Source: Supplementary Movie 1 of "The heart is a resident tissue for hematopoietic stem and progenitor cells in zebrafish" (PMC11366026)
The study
The authors ask whether the endocardium, the endothelial lining of the heart, has any relationship with blood-forming cells in zebrafish embryos and larvae. They use live imaging, single-cell sequencing, photoconversion tracing and genetic perturbation.

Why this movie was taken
Most of their images are confocal stacks of stopped hearts, so here a living heart is filmed while beating. The fish carries Tg(cd41:GFP) (green; low signal marks hematopoietic stem and progenitor cells, high signal marks platelets) and Tg(kdrl:nls-mCherry) (magenta; nuclei of endothelial cells, including endocardial cells). No perturbation is mentioned. One panel, a single optical slice; the ventricle is on the left. The methods give spinning disk imaging at 100 frames per second with a 40x lens for beating hearts, probably used here. The exact age (about 3 days is likely from the text), the time between the frames of this file and the scale are not given.

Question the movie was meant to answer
Where are the cd41:GFP cells in the beating heart, and how do they move relative to the endocardial nuclei and the lumen during the heartbeat?

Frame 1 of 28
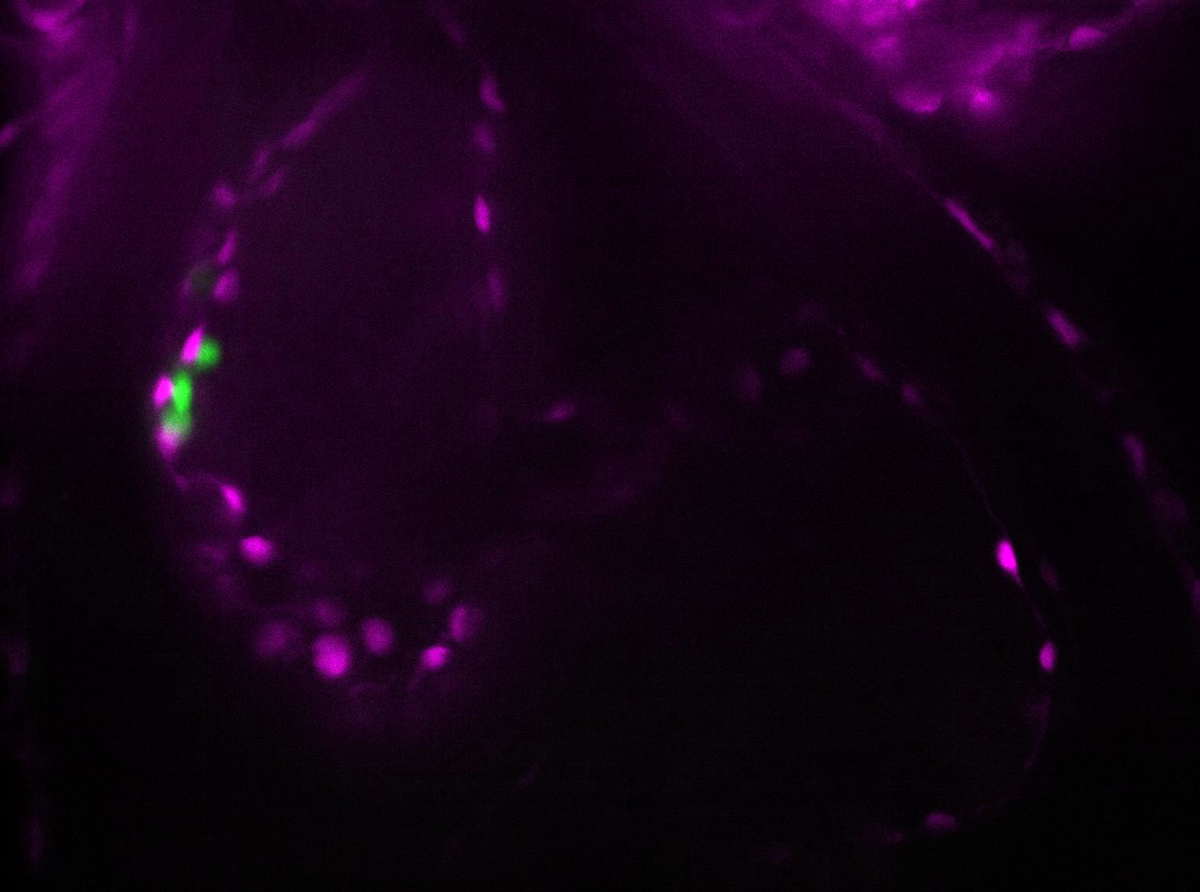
The larval zebrafish heart is a two-chambered pump: the thin-walled atrium fills with venous blood and pushes it through the atrioventricular canal into the muscular ventricle, which ejects it to the outflow tract. Endocardium lines both chambers, and here its kdrl:nls-mCherry nuclei trace the lumens, while the myocardium and most circulating blood are unlabelled and therefore dark. The atrial endocardium is stretched thin, with flat, widely spaced nuclei; the ventricular nuclei are rounder and crowd toward the apex, where the lining may be folding around early trabeculae. The more distant row of nuclei beyond the atrium probably belongs to a neighbouring vessel.

A tight group of about three bright cd41:GFP cells sits against the outer ventricular wall, mostly on the luminal side of the endocardial nuclei, with a much dimmer cell nearer the outflow end. The lowest overlaps an mCherry nucleus, which could mean an endothelial cell expressing cd41 or simply two cells stacked within the slice. Brightness alone does not yet separate progenitors from platelets.

Both chambers look open, but one frame cannot fix the cardiac phase. The beat will test attachment: anchored cells should travel with their neighbouring nuclei, whereas free cells should be swept away by the flow.

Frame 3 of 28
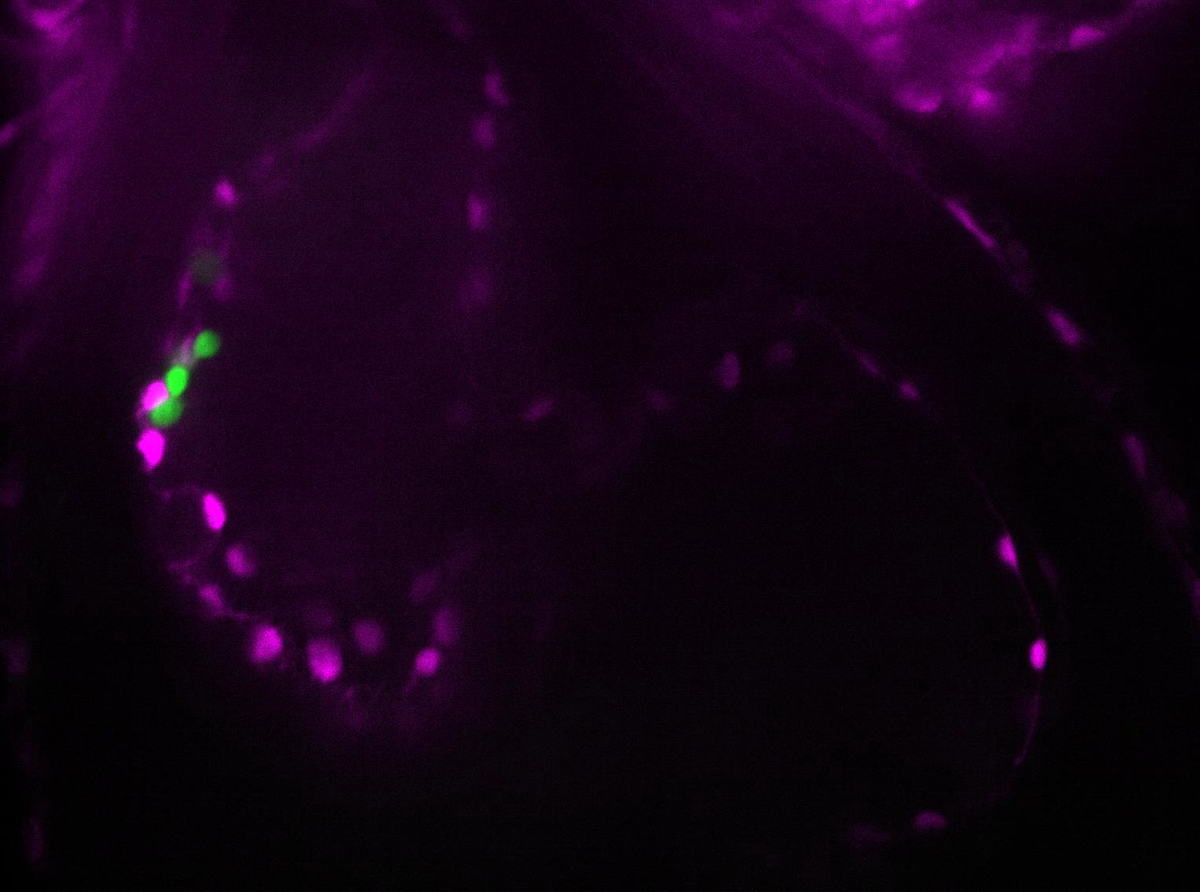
The ventricle is probably at the turn from contraction to early relaxation, before fast filling. It is still small, with its apical lining gathered up, while the atrium is full. The outer ventricular wall swings outward, but the atrioventricular nuclei and inner wall shift the same way, so the chamber is displaced more than widened. The atrial roof barely moves, so nothing yet shows atrial contraction. The vessel beyond the atrium stays still, so this is cardiac motion.

The three bright cd41:GFP cells keep their order and stay against the wall instead of being swept into the lumen, an early sign of attachment, although flow may be slow in this phase. One neighbouring nucleus fades, probably as the wall tilts through the slice. The lowest cell leaves the nucleus below it and now overlaps the one above. Such changing overlap cannot separate stacking from co-expression, especially if the two reporters were not captured at the same instant.

Below them, thin endocardial processes outline a dark pocket between inner and outer nuclei, supporting the idea of lining folded around a trabecula.

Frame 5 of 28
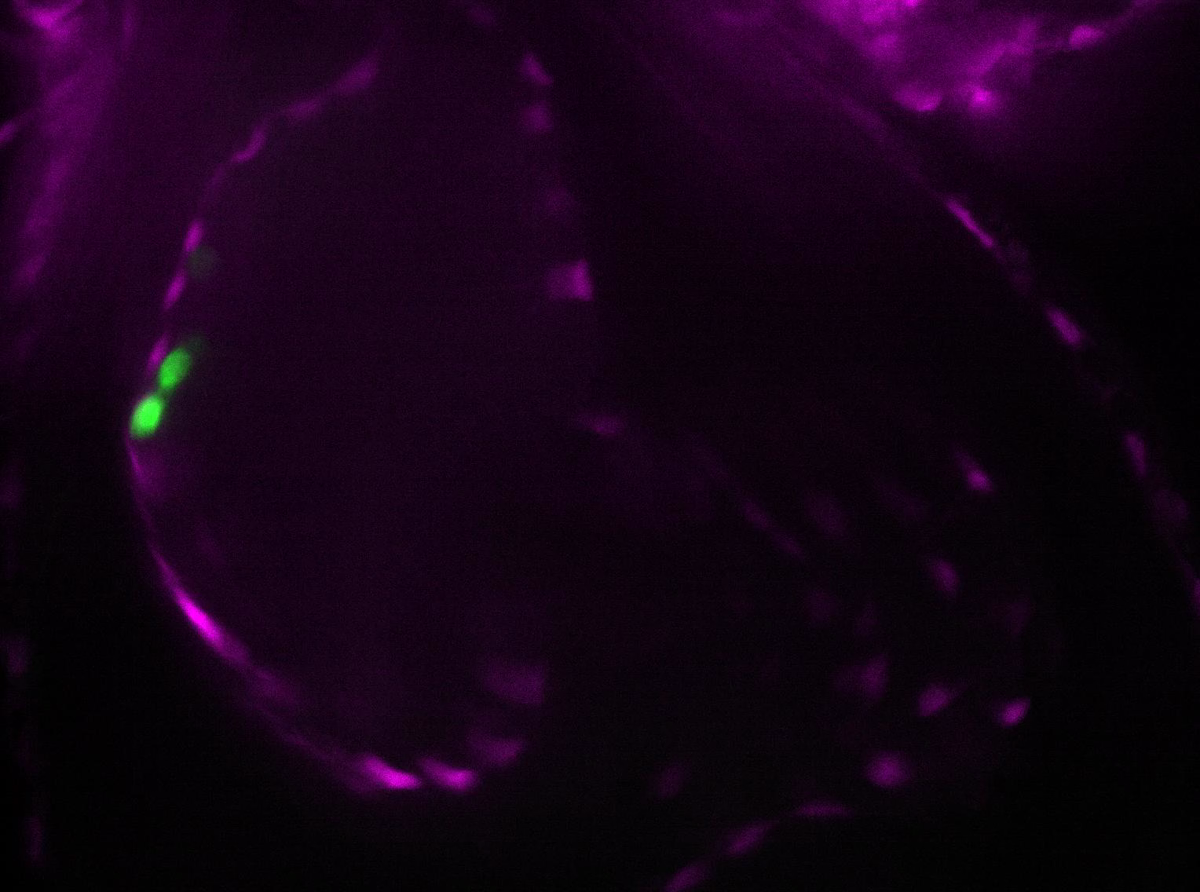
The atrium is now contracting and filling the ventricle. The atrial roof drops sharply, its endocardial nuclei gather into a smaller space, and the ventricle's inner wall, apex and atrioventricular junction all move outward. Most of this comes late in the interval, so atrial systole is brisk and the ventricle clearly expands.

Filling spreads the ventricular endocardium into a single smooth wall with its nuclei further apart. Near the apex the nuclei look long and flat, but they lie along their direction of travel, so this shape probably reflects movement during the exposure at least as much as stretch. The dark pocket is gone, so it was probably at least partly a fold of the less-filled ventricle; a trabecula leaving the slice could look similar.

The cd41:GFP cells move outward with the wall and stay on its luminal side during this inflow, strengthening the case for attachment. Only two bright bodies are now distinct; the others probably left the slice or overlap, though detachment cannot be excluded. The dim cell also stays beside the endocardium.

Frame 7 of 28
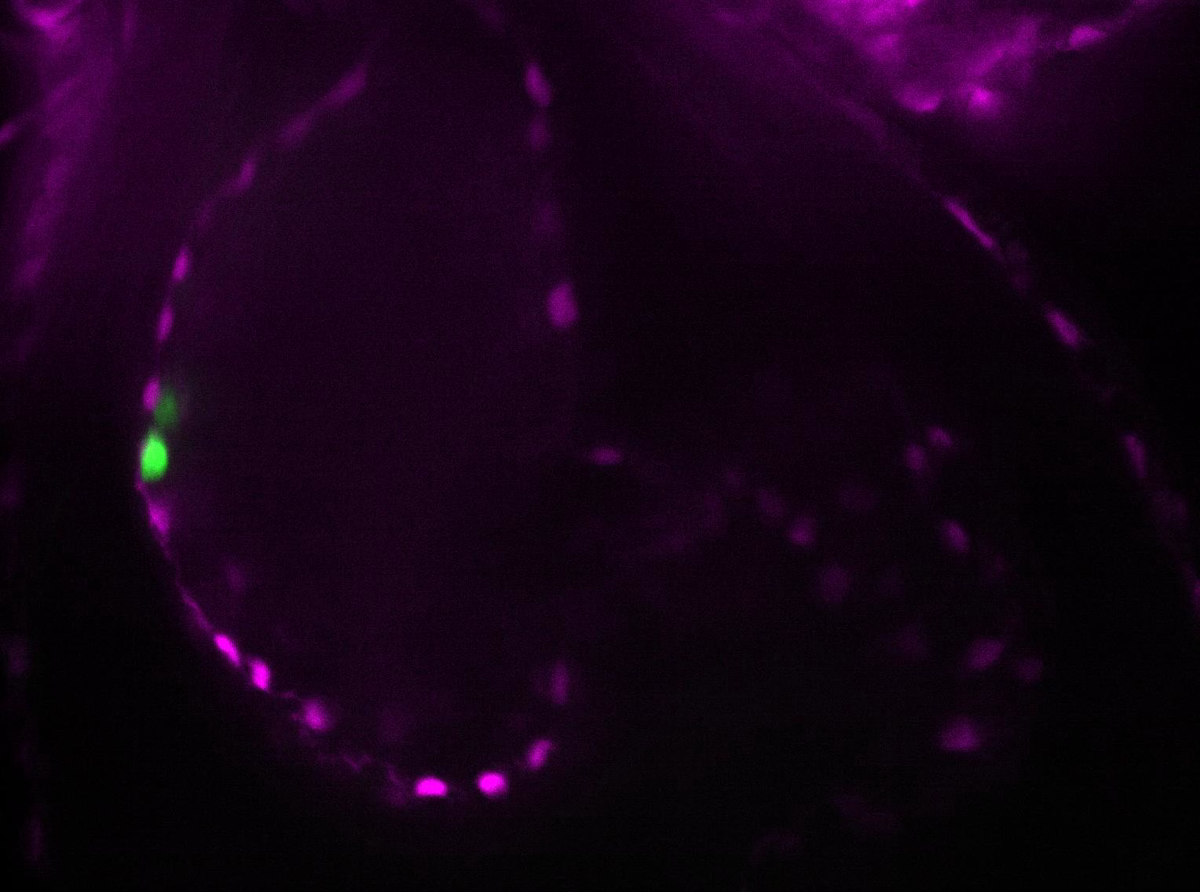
The ventricle has passed its fullest point and is probably beginning systole. Filling slows and stops: the apex barely moves further, then both side walls edge inward, while the outer-wall endocardium slides toward the apex. Fine endocardial processes near the apex go from taut to kinked, as expected if the lining slackens when the myocardium beneath shortens. Atrial nuclei gather tightly and fade, then a separated set reappears, which could mean early atrial relaxation or tissue passing through the slice.

The ventricular nuclei are compact again while the chamber is still nearly full, so their long shape during fast filling was mostly motion smear rather than stretch.

The brightest cd41:GFP cell moves apexward by about the same distance as the nuclei above it, keeping its place in the lining through this reversal, which favours attachment. Its upper neighbour dims and the faint cell nearer the outflow disappears; both probably shifted out of focus, although the faint cell could have detached.

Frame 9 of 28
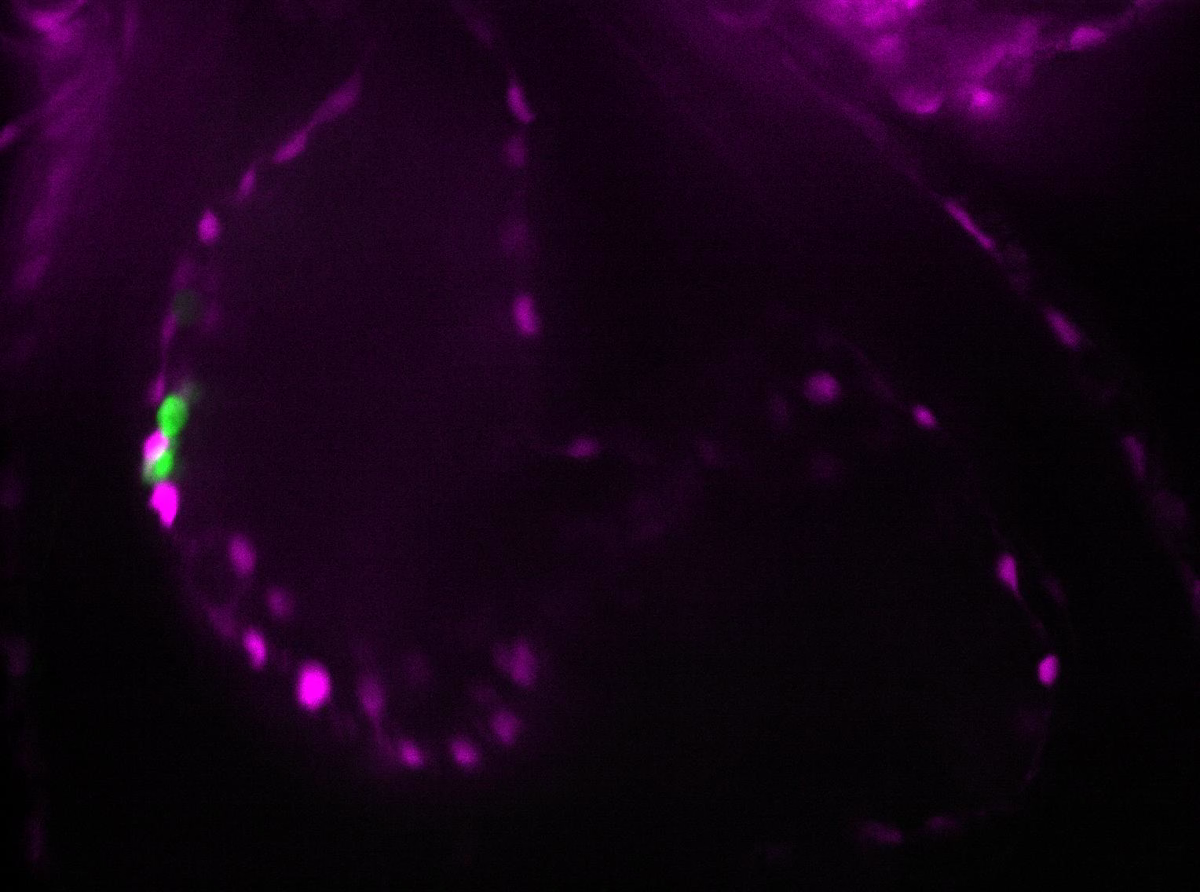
The ventricle is now in systole while the atrium relaxes and refills. Its apex rises and its inner wall moves inward, whereas the outer wall moves less. The atrial roof lifts and its nuclei spread along a widening arc, so the separated set seen earlier did signal early atrial relaxation.

Shortening myocardium probably buckles the endocardium: near the apex, a second row of nuclei emerges on the luminal side, and a faint process again borders a dark pocket. Its return as the chamber shrinks supports a fold, probably around a trabecula.

Blood should now be driven toward the outflow, yet both bright cd41:GFP cells stay at the wall and remain close together, which favours anchorage. The upper brightens and the dim cell near the outflow reappears, so focus shifts probably explain their earlier fading. An endocardial nucleus emerges between the bright cells, overlapping the lower one. A single slice cannot tell stacking from co-expression, and if the two reporters were captured at slightly different moments, a moving wall would change the overlap by itself.

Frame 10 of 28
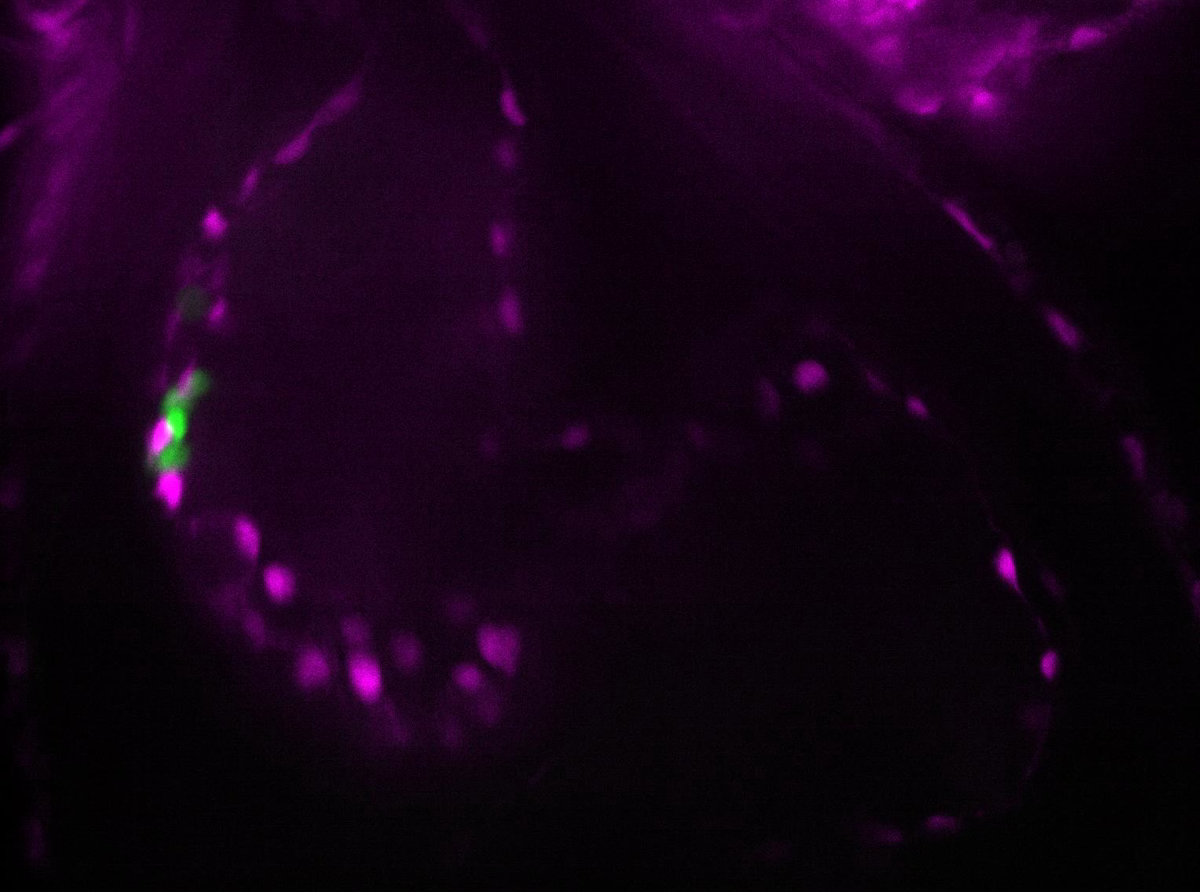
The ventricle keeps contracting and the atrium keeps refilling. The ventricular apex rises toward the base and the inner wall moves inward, while the outer wall shifts only slightly, so shortening is mainly along the chamber's length. The atrioventricular nuclei and atrial roof lift with it. Near the apex, the luminal row of endocardial nuclei sharpens while several outer ones fade; a fine process still borders a dark pocket, consistent with folding around a trabecula, although the wall is also moving through the slice.

The cd41:GFP cluster shifts inward and toward the base with the two adjacent endocardial nuclei, despite probable ejection. It now resolves into a chain of at least three cells, so the missing members more likely left focus than detached. The dim cell also moves with its nearest nuclei, and a nucleus appears on its luminal side. It may therefore lie within or beneath a fold of lining rather than directly on the lumen, which this slice cannot settle.

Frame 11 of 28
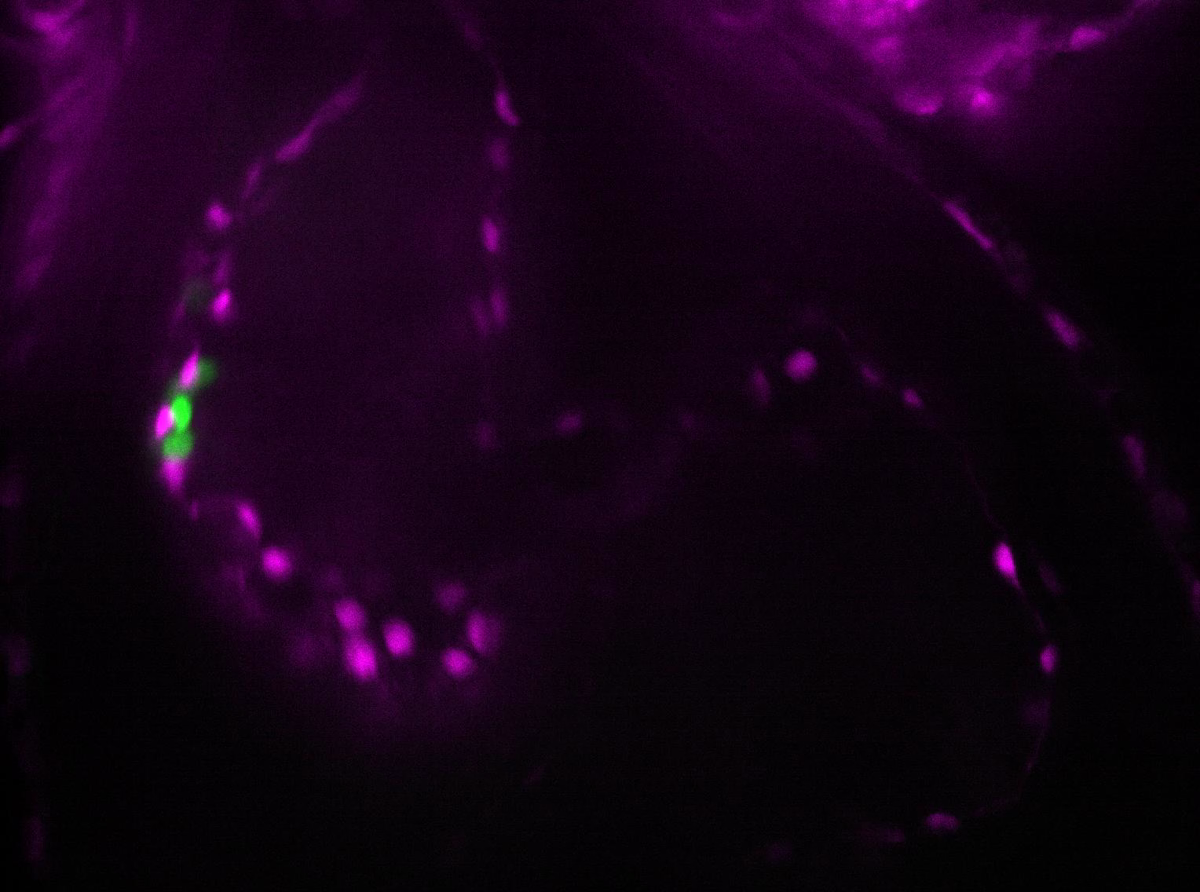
The ventricle is still in systole, and its shortening is graded along the wall. Endocardial nuclei near the outflow barely move, those beside the cd41:GFP cluster move further toward the base, and those at the apex move most, as expected if the apex is drawn toward a more fixed outflow end. The inner wall also moves inward. The atrioventricular junction and atrial roof rise while the far atrial wall stays almost still, so the ventricle's pull could help the atrium refill, alongside venous inflow that is not visible here.

The luminal apical nuclei brighten as an outer one fades, and a second nucleus appears luminal to the inner wall; both fit further folding or tissue crossing the slice.

All three cd41:GFP cells move baseward with the wall, so they share its motion despite probable ejection. The brightest cell now lies beside its neighbouring nucleus with only a narrow overlap; this suggests two cells, but a small timing difference between the reporters could do the same. The dim cell still lies outside a sharpening endocardial nucleus, which fits a position within or beneath a fold.

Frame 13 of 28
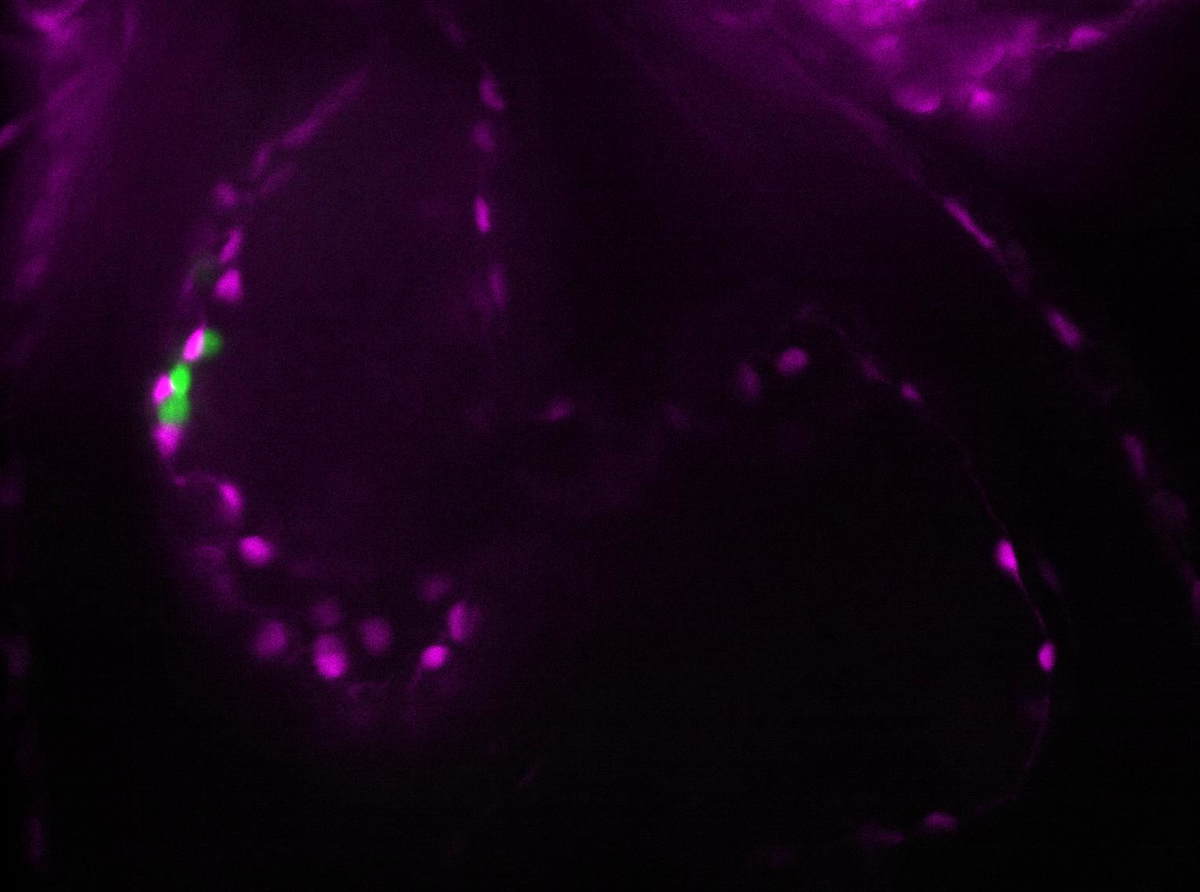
The ventricle is probably nearing the end of longitudinal shortening, and its motion turns from lifting to swinging. The apical endocardium first rises slightly, then stalls and shifts sideways toward the outer wall, while the cd41:GFP-bearing wall and the inner wall keep moving baseward. The gradient with the apex rising most was therefore one phase of systole. Rotation of the contracting ventricle could produce this pattern. The atrial roof also almost stops rising. The endocardium has now returned to its layout in frame 1, so one beat takes about 12 frames.

Apical nuclei exchange focus: an outer one sharpens as luminal ones fade, and the second inner-wall nucleus dims. Tissue is crossing the slice, so this is weak evidence of folding, though a fine process still arches over the dark pocket.

The three bright cd41:GFP cells travel baseward with the wall, and the dim cell follows its neighbour, remaining outside it, which further favours attachment. Unlike the nuclei, the GFP cells do not quite repeat frame 1: the lowest sits further baseward against the same nuclei, and the uppermost is dimmer. The GFP image may be at a slightly different moment of the beat from the nuclear image.

